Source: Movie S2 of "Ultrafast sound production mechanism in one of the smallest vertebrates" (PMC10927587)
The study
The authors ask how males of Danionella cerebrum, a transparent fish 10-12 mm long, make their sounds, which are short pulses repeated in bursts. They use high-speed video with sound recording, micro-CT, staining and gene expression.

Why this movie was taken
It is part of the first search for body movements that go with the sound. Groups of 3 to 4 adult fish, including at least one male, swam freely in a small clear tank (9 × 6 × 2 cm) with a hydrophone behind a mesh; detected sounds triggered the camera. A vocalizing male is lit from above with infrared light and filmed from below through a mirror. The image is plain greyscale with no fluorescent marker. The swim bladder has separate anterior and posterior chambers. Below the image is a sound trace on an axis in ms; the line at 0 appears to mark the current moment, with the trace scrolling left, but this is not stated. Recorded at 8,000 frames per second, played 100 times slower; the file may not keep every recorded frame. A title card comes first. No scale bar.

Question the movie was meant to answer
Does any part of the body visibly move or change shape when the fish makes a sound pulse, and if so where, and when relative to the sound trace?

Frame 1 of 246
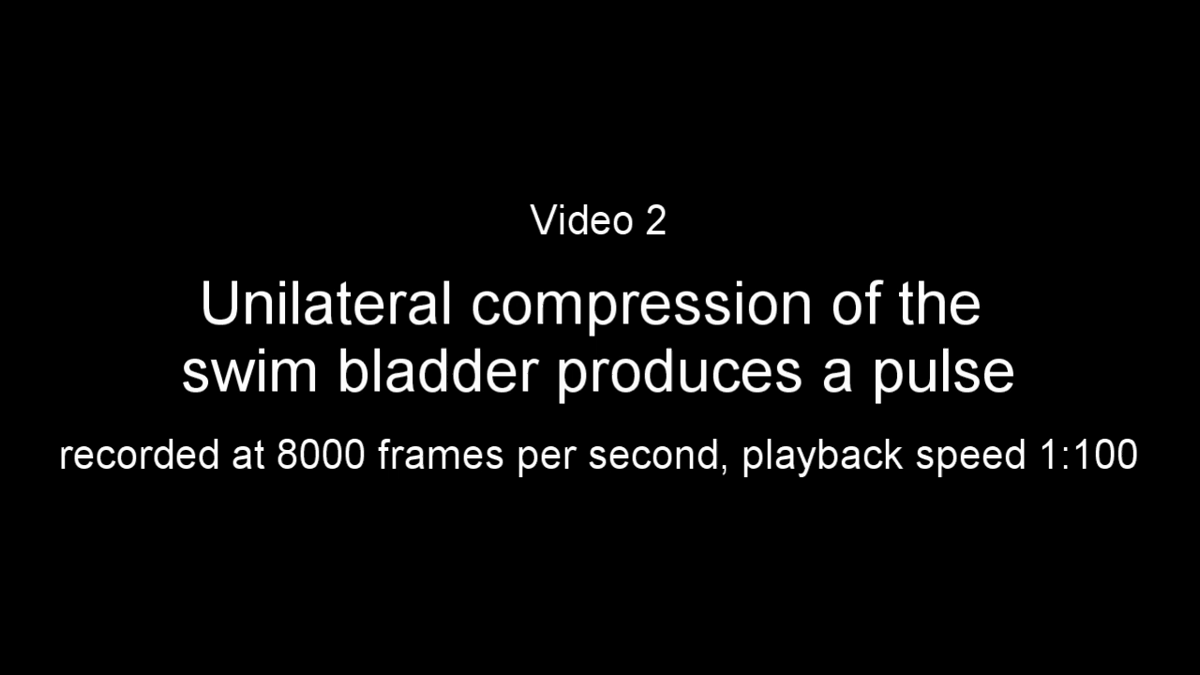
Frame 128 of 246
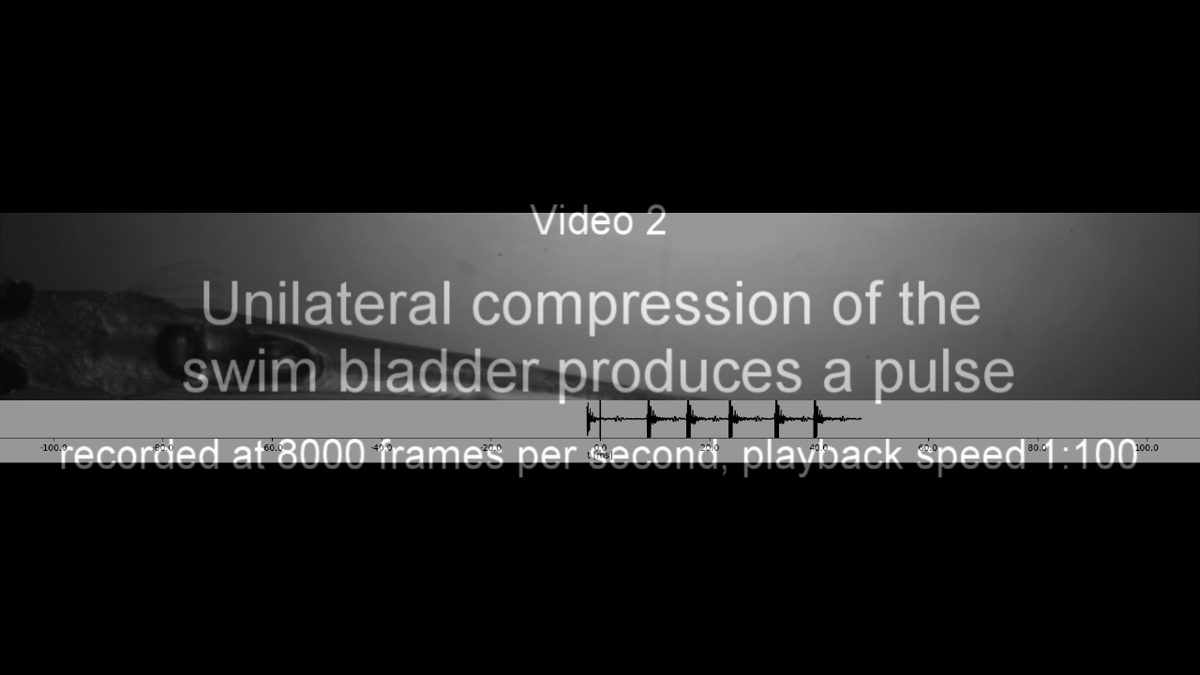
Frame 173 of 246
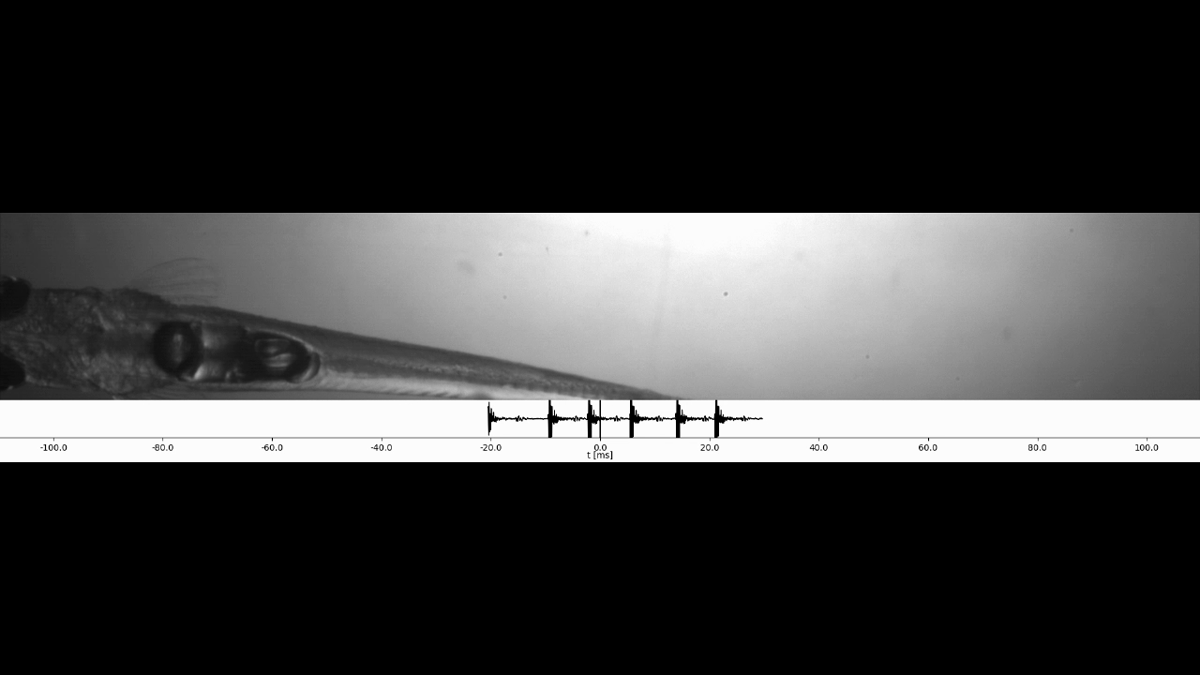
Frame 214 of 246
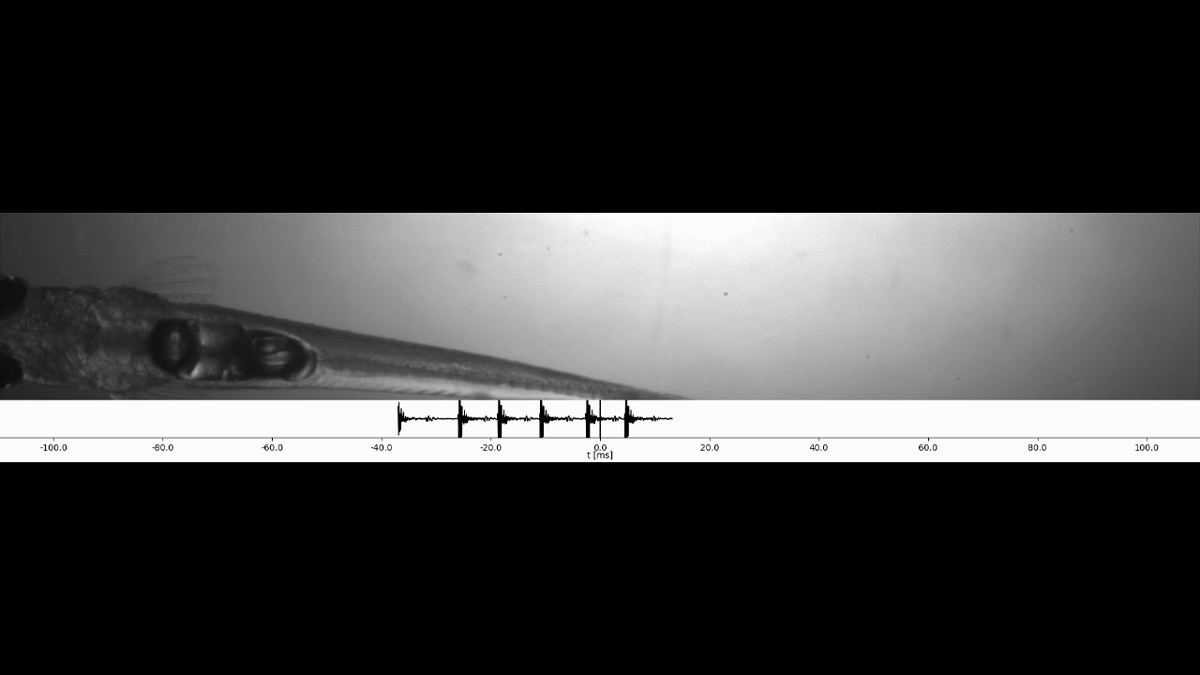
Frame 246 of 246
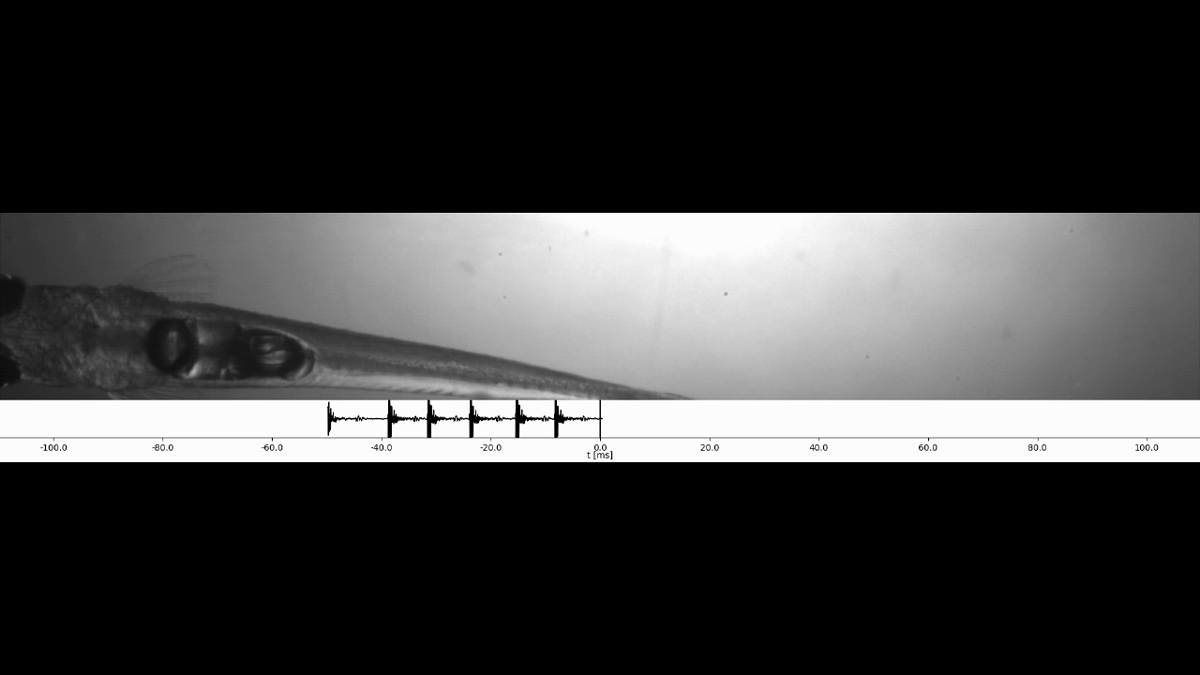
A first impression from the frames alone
A weak second sound coincides with the wall springing back. In the frames each loud pulse is followed about 5 ms later by a small ripple. My frame-by-frame notes place each ripple within about 0.3 ms of the release of the pressed wall, and the latest ripple followed the longest-held push (the first, which is partly hidden by the title). A fixed tank echo should not shift with hold time. Inference: each muscle cycle makes two sounds, a loud one on pushing in and a much quieter one on release. The asymmetry suggests that the inward move contains a sharper event, such as a strike or the sudden release of stored tension, which the recoil lacks. The hold times span only 4.3 to 5.1 ms and there are six events, so the correlation is weak.

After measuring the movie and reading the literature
Quiet second sound when swim bladder springs back
In this movie each of six loud clicks of a tiny fish is followed about 5 ms later by a much quieter sound just as the dented swim bladder wall pops back out, which is real but is already described by the movie's own paper as the "after-pulse".

Male Danionella cerebrum make each loud pulse as one side of the front swim bladder chamber is suddenly dented. The first reader noticed a faint ripple about 5 ms after each pulse and proposed that it is made when the dent pops back out. In this movie the timing holds, and the paper already says so.

I rebuilt the sound trace by stacking its scrolling copies over 114 frames. All six pulses are followed by a small ripple of nearly the same shape; most of the loud pulses are clipped. I registered the fish and followed the brightness of the two front flanks. The dent appears within about 0.2 ms of onset in pulses 2-6 and reverses 4.4-4.8 ms after onset. The ripple rises 0.27-0.51 ms after the half-way point of the return in six of six pulses. This is one burst from one fish.

Tests against a fixed echo are mixed. Within the burst, the link between hold and ripple delay depends on the first pulse and is not significant without it. In Movie S5, where dents usually last 6.4-7.1 ms, the last of 16 pulses has an isolated ripple peaking at 7.6 ms, after release at 6.2 ms and with no next pulse. But only two of 16 pulses resolve such a bump, since the others run into the next pulse, and five of 16 have a smaller bump near 5.1-5.4 ms, before release. In Movie S6, three of nine releases have no bump and six have one late, at 5.9-6.3 ms. S3 could not be measured and S8 was too noisy. An independent point favours the recoil: the paper shows an after-pulse in a waveform tied to its large tank. Cause remains inferred from timing.

The source paper marks the "after-pulse" in Fig. 1B and E, ties it to swim bladder relaxation using this same movie in Fig. 2B and C, and explains its quietness by relaxation taking 0.4-0.6 ms against under 0.125 ms for compression. It is step 4 of the model, in which a cartilage under tension snaps free and strikes the bladder. The reader's inferred strike or stored-tension asymmetry is the paper's own conclusion. In pearl perch the pattern is reversed, with the louder part on recoil.

The finding is real in this movie, sensibly interpreted, and already published. Nothing of substance is left as new.

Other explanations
1. Fixed tank echo of the loud pulse (about 7%). For: S2 pulses 2-6 have ripples within 5.1-5.4 ms; 5 of 16 S5 pulses have a small bump at nearly the same 5.1-5.4 ms, before release; S6 bumps come at 5.9-6.3 ms whatever the release. Against: S2 pulse 1's ripple is 0.3-0.5 ms later; the last S5 pulse peaks at 7.6 ms with almost nothing near 5.3 (prominence 0.18); direct echo paths in a 9 x 6 x 2 cm tank are a fraction of a millisecond (inference, 1,500 m/s); the paper shows an after-pulse in a large tank too.
2. Loading or catch noise of the next muscle stroke (about 4%). For: in S5 the rise after release runs into the next pulse in most of pulses 1-15. Against: the last S5 pulse has a ripple and no next pulse; S2 pulse 1 has one over 5 ms before the next stroke.
3. Display or compression artefact (under 1%). Against: same waveform in 6 of 6 events, survives stacking over 114 scrolling frames, and appears in the paper's own waveforms.

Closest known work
PMC10927587 (source paper, opened): same movie, same observation, same explanation, including the strike and stored-tension asymmetry. Nothing of substance is left as new.
PMC3251524 (pearl perch, opened at key passages): also a two-part sound per muscle cycle, but reversed, weak on contraction and loud on recoil, with no cartilage strike.
Carapid and catfish snap-back mechanisms are cited inside the source paper; those papers were not opened.

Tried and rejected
Hold-time regression within S2: range too narrow, driven by pulse 1. First S5 and S6 peak search: windows ran into the next pulse or the ringing, so most peaks sat at a window edge. Repeated with a bump test: S5 post-release bump above 1 ink unit in 2 of 16, bump at 5.1-5.4 ms in 5 of 16; S6 bump at 5.9-6.3 ms in 6 of 9, none in 3 of 9. S5 mean ink rises after release relative to 5.8-6.5 ms in 15 of 16 pulses, but this may be the next pulse's build-up, so it is not counted. S3 trace extraction failed (edge detector locked on the frame border), so S3 gives no result. S8 only viewed; noisy trace, no distinct ripple seen. First PCA mixed drift and glare into the signal; fixed flank patches used instead.

